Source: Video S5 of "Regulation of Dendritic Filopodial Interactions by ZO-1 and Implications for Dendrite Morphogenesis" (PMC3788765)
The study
The authors culture hippocampal neurons from embryonic day 18 rats and raise or lower the level of ZO-1, an F-actin-binding scaffold protein associated with the nectin and cadherin adhesion systems. They then examine the neurons' dendrites and the fine filopodia on them, in fixed and living cells.

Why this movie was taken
It is the knockdown half of a pair; Video S4 shows a neuron given control siRNA. The neuron here received siRNA against ZO-1 (transfected on day 3 in vitro) and expresses EGFP, shown in white, which fills the cell and reports its shape only; neither ZO-1 nor any axon or dendrite marker is shown. Single panel, spinning-disc fluorescence, 20x lens. Images were taken every 30 min from 5 to 6 days in vitro; the file has about 60 frames, which would be about 30 h. No clock or scale bar is visible in the frames checked.

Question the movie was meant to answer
How do the cell's processes and filopodia behave over time when ZO-1 is reduced, compared with a control neuron?

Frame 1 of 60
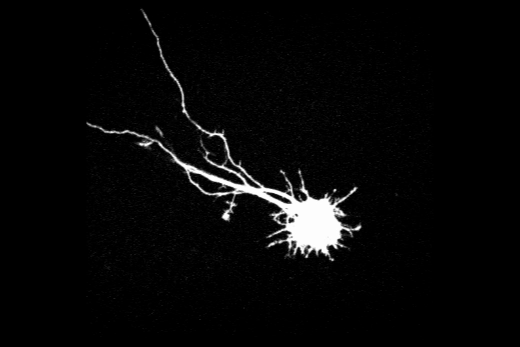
This young hippocampal neuron is building its arbor from two cytoskeletal systems: microtubules that support and supply the long processes, and actin bundles that push out filopodia. In cultured neurons generally, filopodia extend when actin polymerises at their tips and withdraw when retrograde flow wins; those that gain adhesion, or are invaded by microtubules, can persist and become branches. ZO-1 could influence that choice by coupling nectin and cadherin adhesions to F-actin. The experiment lowers ZO-1 and asks whether filopodia and processes then form, persist or retract differently from those of the control cell.

About two days after siRNA transfection, the neuron is alive-looking and strongly asymmetric. Its major processes leave one side of the soma, run together as a stout trunk and divide into branches, two of which continue as long, thin neurites. Either could be the axon, but EGFP cannot tell. A short side branch ends in a swelling with fine spikes, probably a growth cone. Around the rest of the soma the cell bears many short protrusions, some filopodia-like and others thick enough to be young neurites. One frame cannot show whether knockdown caused this. Because filopodia often turn over within minutes, 30-min sampling will mainly reveal persistence and net remodelling.

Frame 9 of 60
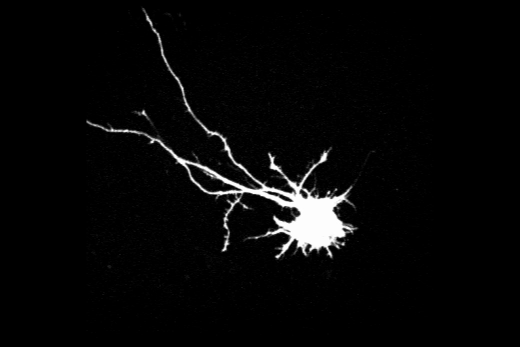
The neuron is testing many short processes around its soma and keeping few, while its long neurites hold their course. Over about 4 h, somatic processes reach out with growth-cone-like tips, thin to threads and withdraw, some within one or two samples. One on the trunk side extends, becomes thin and kinked, and fades away over the next 1.5 h as two others with swollen tips rise nearby. Actin-driven advance probably outpaces lasting adhesion or microtubule support, so tension pulls them back. Thick protrusions are therefore not yet committed neurites.

The trunk is changing too: its stout, straight shaft keeps only about 60% of its starting EGFP signal, and its blurred tip, which lay beside the lower long neurite, has drawn back. That neurite's own thin root is unchanged, so the stout shaft is probably a separate process lying over it.

The short side branch below the trunk roughly doubles in length early, loses its terminal swelling, and persists with spiky protrusions and a side twig, probably because microtubules have entered it. A thin branch between the two long neurites disappears, while a new one sprouts from the lower neurite. Both long neurites appear to leave the imaged field, so their tip growth cannot be judged. Weak adhesion after ZO-1 loss could explain the turnover, but normal young neurons also do this, so the control must decide.

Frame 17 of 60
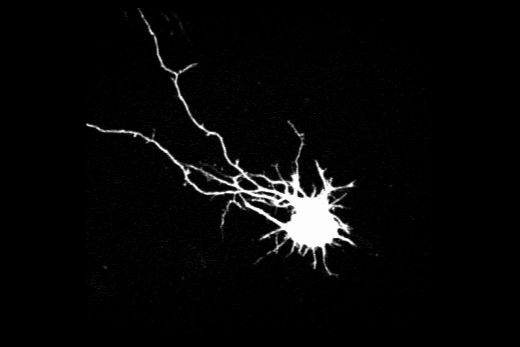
The neuron keeps turning over its somatic processes, but one that reaches its own arbor lasts. Within about 2 h, processes from three sides of the soma grow to about a soma diameter or more. Two then withdraw; the third shortens, and now ends in a thin, bent thread. Fast extension therefore does not secure them, as expected if adhesion or microtubule support stays weak.

By contrast, a process beside the trunk reaches the base of the side branch within about an hour, then persists, thicker and straighter. Contact may anchor it under tension, though overlap at this resolution does not prove adhesion. The trunk opens into a mesh as other new processes run along it and its stout, straight shaft thins to about a third of its starting signal, leaving the lower long neurite's own slender root in view. That side branch has thinned and shortened, which weakens my earlier suggestion of microtubule stabilisation.

The lower long neurite's new branch lengthens for a couple of hours, then shrinks to a spur. The upper one has just put out a side branch, and its shaft bends toward it, probably pulled by the branch. Without the control, none of this can be assigned to ZO-1 loss.

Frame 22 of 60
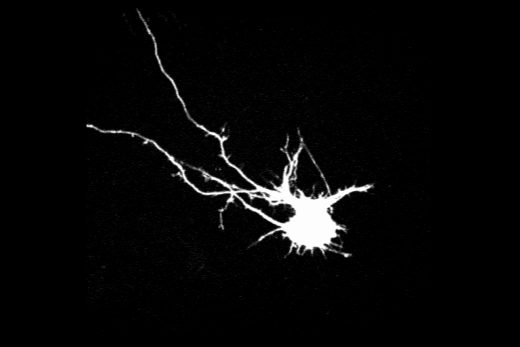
The neuron is consolidating: its sprouting gives way to fewer, thicker processes, and those that meet one another outlast most free ones. Within 30 min, a process from the far shoulder of the soma reaches the thin thread on the trunk side. The two stay joined as an arch for at least 2 h, while the far arm thins to a straight, apparently taut thread and the trunk-side arm gains parallel strands. They probably adhere and pull on each other, though overlap remains possible.

The trunk mesh closes up into a compact bundle, probably by zippering plus withdrawal. Its straight shaft ends at first in a splayed growth cone well short of the lower long neurite, then regrows to it within about an hour, so it is a separate process. On the far side, two neighbouring processes give way to one stout process about a soma diameter long, by merging or loss of one.

The upper long neurite straightens within 30 min while its side branch is still about full length; the branch then withdraws within 2 h. Any pull was therefore brief, and ended before the branch let go of its ground. Nearer the soma, a spiky tuft forms at another bend. Self-contact evidently still occurs under knockdown, but its strength needs the control.

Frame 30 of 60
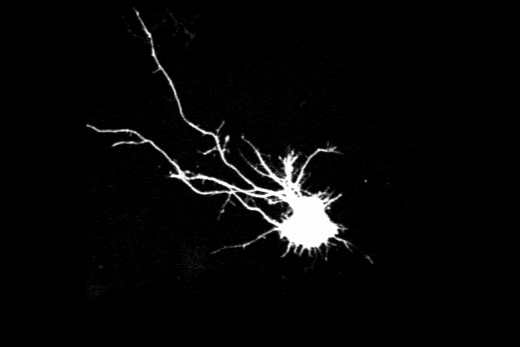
The neuron has gone back to sprouting, so the consolidation I described was only a pause, and contact and thickness proved poor guides to survival. The arch is down to a faint link within 30 min and comes apart within an hour; its far arm stands as a free thread, and 30 min later only a short stub is left. The stout far-side process first lengthens and thins, then retreats to short stubs over about 3 h, probably because microtubules or adhesions never secured it.

Meanwhile the trunk bundle splays. One of its processes elongates toward the nearest long neurite within about 1.5 h and persists, while another, with a splayed tip, exceeds a soma diameter in the final 30 min. A soma process below the trunk stays short for hours, then roughly doubles in length within an hour.

The long neurites keep their course but branch: one gains spiky twigs at its bend, the other a new side branch. Faint, thin, branched threads have also gathered beside the upper neurite where it leaves the field; they could be its own fine branches or another labelled cell's. Outgrowth clearly continues under knockdown; whether persistence is reduced still needs the control.

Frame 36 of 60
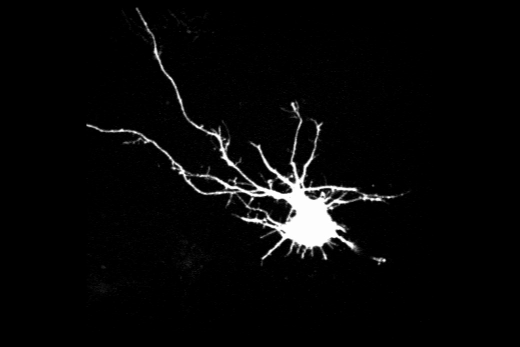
The neuron now restarts growth from existing stumps as well as sprouting anew. A splayed tuft on the trunk collapses into one long, straight shaft within 30 min, peaks at about two soma diameters by 1.5 h, then shortens slightly and kinks behind a growth-cone-like tip. The tuft was probably a broad, actin-rich growth cone whose filopodia resolved into one direction, perhaps with microtubules following.

Its two neighbours thin and pull back within 1–1.5 h, leaving thick, blunt stumps, then regrow to about a soma diameter. The stumps probably keep the microtubules and membrane for a quick restart, so the neurite-facing process I called persistent was only between cycles.

The thread below the trunk fades away within 1.5 h, and new processes later appear nearby. On the far side, a new trunk process shoots out within 30 min and reaches a second process from the soma shoulder; the two then cross or run along each other well past the soma, though overlap does not prove adhesion. The link to the side branch becomes thin and crooked, weakening my idea of anchorage under tension.

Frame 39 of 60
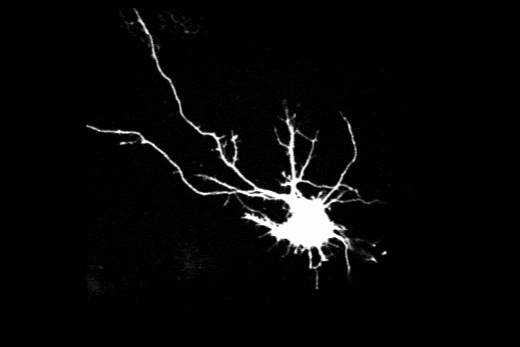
The neuron is shifting growth between neighbouring processes, and one upright trunk process may have carried an actin wave. A spiky swelling forms at its base within 30 min; 30 min later the swelling has gone and the shaft is thicker and forked at its tip. In younger cultured hippocampal neurons, such growth-cone-like waves travel outward at 2–3 µm/min; some find that they widen the shaft and give bursts of extension (PMC4805541), others that they do not boost net growth (PMC5741660). At that speed 30-min sampling cannot show one moving here. The fork's side arm then thins while the main shaft stays stout.

Meanwhile the neurite-facing process withdraws to stubs over 1.5 h, so regrowth from its stump did not secure it. The trunk's once-stout straight shaft, now thin, lets go of the lower long neurite, again suggesting weak contact. On the far side, a new process outgrows a soma diameter within 30 min, reaches about two by an hour and then holds. On the upper long neurite, a fan-shaped growth cone narrows into a branch that lasts at least an hour. Growth and branching continue despite knockdown.

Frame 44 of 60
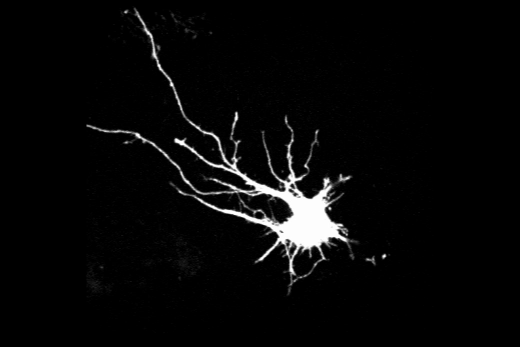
The neuron is redistributing growth toward the side that carries its long neurites, while far-side processes collapse. The stout, splayed stub below the trunk extends to about two soma diameters within an hour, then creeps on more slowly as its distal shaft thins. Microtubules probably filled it behind an actin-rich tip, but this has not yet proved lasting.

On the upper long neurite, a spur near the trunk becomes a broad growth cone, then a stout branch within 30 min. A spiky swelling on the trunk precedes it, consistent with an actin wave feeding it. My wave reading of the upright process is weaker: the swelling recurs at its base, but after a brief extension its tip bends, thins to a thread and is lost within 1.5 h. A new neighbour elongates meanwhile.

The far-side process I said held withdraws within 2 h, and a splayed stub regrows nearby. Knockdown thus still permits vigorous outgrowth; whether it shortens process lifetime needs the control.

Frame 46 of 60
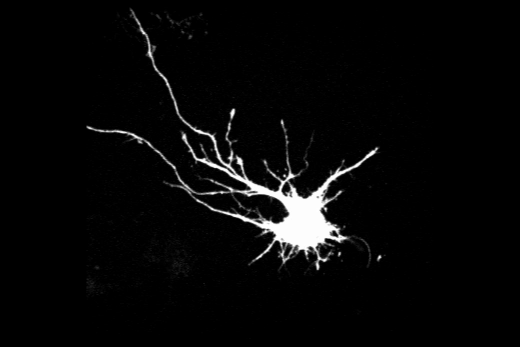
The neuron swings growth back to its far side, so the bias toward the long neurites I described was only brief. The splayed far-side stub narrows into one stout shaft with a swollen tip within 30 min, then lengthens by well over half a soma diameter in the next 30. This repeats the earlier trunk tuft's sequence, probably as a broad actin-rich front resolves into one direction and microtubules follow.

The new stout branch on the upper long neurite loses its old tip, swells and forks, then grows out at an angle: it is steering, not simply retracting. A short branch with a swollen tip sprouts nearby within 30 min.

Meanwhile, one upright trunk process halves in length and another fades to a thread. Beneath the soma, two processes joined by a thread come apart within an hour, again suggesting weak self-contact. The process below the trunk thins and now crosses the lower long neurite, though overlap does not prove adhesion.

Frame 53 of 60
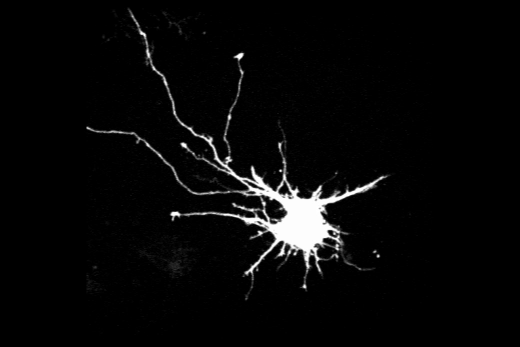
The neuron hands growth from one far-side process to its neighbour, so what looks like one lasting neurite is really a replacement. The stout shaft lengthens for about an hour, then shortens with a splayed tip and is a stub by the end. Beside it, a short process first shoots out as a thin thread, then thickens into the new stout shaft, perhaps because microtubules and material follow its tip.

On the upper long neurite, the slim branch that began as a fan-shaped growth cone, nearly still in the hour before, roughly doubles in length within 1.5 h. Its tip forks, pauses for about 1.5 h, then resolves to one growth cone, probably as one arm wins support. The steering branch next to it fares worse: its new arm thins to a thread and is lost within 2 h, and the swollen tip that regrows makes little headway. Thickness again did not predict which branch would win.

The process crossing the lower long neurite withdraws from it, then regrows on a separate course. The neurite barely bends on release, so there was little pull or lasting adhesion. Processes beneath the soma extend within 1–1.5 h, then thin or shorten. Knockdown spares outgrowth and turning; any loss of persistence needs the control.

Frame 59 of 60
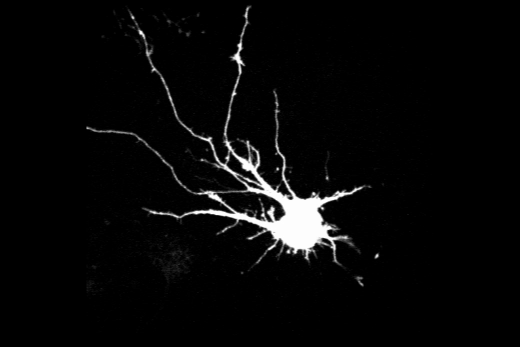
The neuron is concentrating growth into a few long processes while its far side and underside retract. The slim branch on the upper long neurite advances little for about 1.5 h, then lengthens quickly over an hour to the field edge. A spiky swelling then forms close to its former pause site; in cultured cortical neurons, growth-cone pausing marks later branch points (Szebenyi et al. 1998, cited in PMC5645936), though an actin wave is also possible. The steering branch beside it gains nothing and thins.

Meanwhile, a stump on the trunk extends, arches over and meets the slim branch near its base. By the end a stout shaft appears to run straight into it, perhaps giving it a second supply route, though overlap remains possible. An upright trunk process regrows to nearly two soma diameters beside a fading thread. The process below the trunk lengthens and thickens, probably with microtubule support, and a splayed twig reaches the lower long neurite.

The replacement far-side shaft thins as it extends, then retracts, so thickening again did not secure it. A sprout beside it becomes a fading strand without a visible link to the cell, probably severed or too thin to detect. Growth persists under knockdown; its effect on stability still needs the control.

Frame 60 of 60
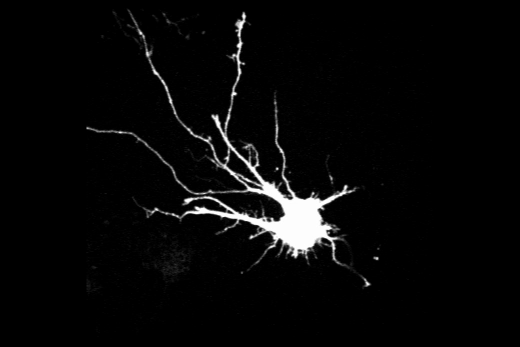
The neuron is sending growth outward along existing shafts. On the slim branch, the swelling breaks up into small spikes while a new one appears about 0.7 soma diameter nearer the tip, which thickens but pulls back slightly. An actin wave could do this, since waves make growth-cone tips retract as they arrive (PMC5741660). But at 2–3 µm/min a wave would cover 60–90 µm between samples, probably more than this shift, so the two may be separate swellings, and the spikes left behind still fit a branch point.

The trunk process likewise loses its swelling and, within 30 min, has a stout, forked end about half a soma diameter beyond the slim branch. It therefore crosses that branch, so my second supply route was probably overlap. Another swelling now sits at the base of the trunk.

Below the trunk, the splayed twig leaves the lower long neurite and lengthens beside it without bending it, while the main shaft thins distally. The far-side shaft shortens and forks. Under the soma, an apparently isolated tip is now joined by a visible shaft, so undetectably thin links can mimic severing. Outgrowth continues under knockdown; stability still needs the control.

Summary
The neuron extends processes with actin-rich tips and probably keeps those that microtubules and adhesion support. EGFP reports only the resulting shape. Over about 29.5 h, a framework of two long neurites persists, while nearly everything around it turns over. Even the stout shaft that dominates the trunk at the start, a separate process lying over the lower neurite, thins to about a third by 8 h, reconnects for a while, lets go around 19 h and ends as a faint thread.

In the first 8 h, somatic processes extend and often withdraw within 0.5–2 h. Around 10.5 h, fewer, thicker processes remain and two form an arch (frame 22), but by 11.5 h the arch has parted and sprouting resumes. Around 14.5–19 h, trunk processes cycle between retraction to stumps and regrowth. From about 20 h, growth strengthens on the side carrying the long neurites. On the upper one, a slim branch that began as a fan-shaped growth cone (frame 37) doubles between 22.5 and 24 h and later reaches the field edge, while its stouter neighbour steers, stalls and thins. The process below the trunk becomes a long, branched arbor (frames 46, 60). Far-side processes repeatedly replace one another. The total length of its processes in view rises by roughly 40%, after much trial and error.

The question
The movie answers the question partly. With ZO-1 siRNA, this neuron still extends, branches, turns and keeps its long neurites. Many shorter processes last only one to a few hours, even after thickening (frames 22–30, 46–53), while a few become long. Short filopodia-like protrusions fringe the soma throughout (about 13–19 at any time, without a trend), but 30-min sampling cannot follow individual ones or measure their lifetimes.

The control neuron of Video S4 also sprouts and withdraws processes, so turnover itself is not a knockdown effect. It differs in what lasts: about five main processes leave different sides of its soma and stay throughout, whereas only the trunk side does so here. Its total process length rises by about 60%, and about 82% of its process outline is still in place after 8 h, against 74% here. This fits weaker stabilisation, but each condition is one cell, the control was already more elaborate at the start, the display scaling differs, and remaining ZO-1 is not shown.

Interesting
1. Spiky swellings appear along shafts before or during thickening, forking or branching (frames 39, 44, 59–60). They could be actin waves. I am moderately unsure: their travel is not resolved, and whether waves promote net growth is disputed (PMC4805541, PMC5741660). Imaging an F-actin reporter every 1–2 min, with and without ZO-1 siRNA, would test it.

2. Retracted processes leave stumps that often regrow, neighbours replace one another (frames 30–36, 46–53), and the first stout shaft wanes as other shafts thicken. Stumps may keep microtubules, and branches of one tree may compete for material, as proposed elsewhere (PMC3911915). Regrowth is clear; the mechanism is a guess. Tubulin and EB3 imaging, plus local microtubule disruption, would test it.

3. Processes of this one cell meet and part, as in the arch (frames 18–24) and at the lower long neurite, which barely bends on release (frames 46–53). This could mean weak adhesion or normal self-avoidance. Separation is fairly sure, true contact less so. Higher-resolution imaging with nectin and cadherin reporters, in control, knockdown and ZO-1-rescued cells, would separate these, alongside protocadherin disruption.

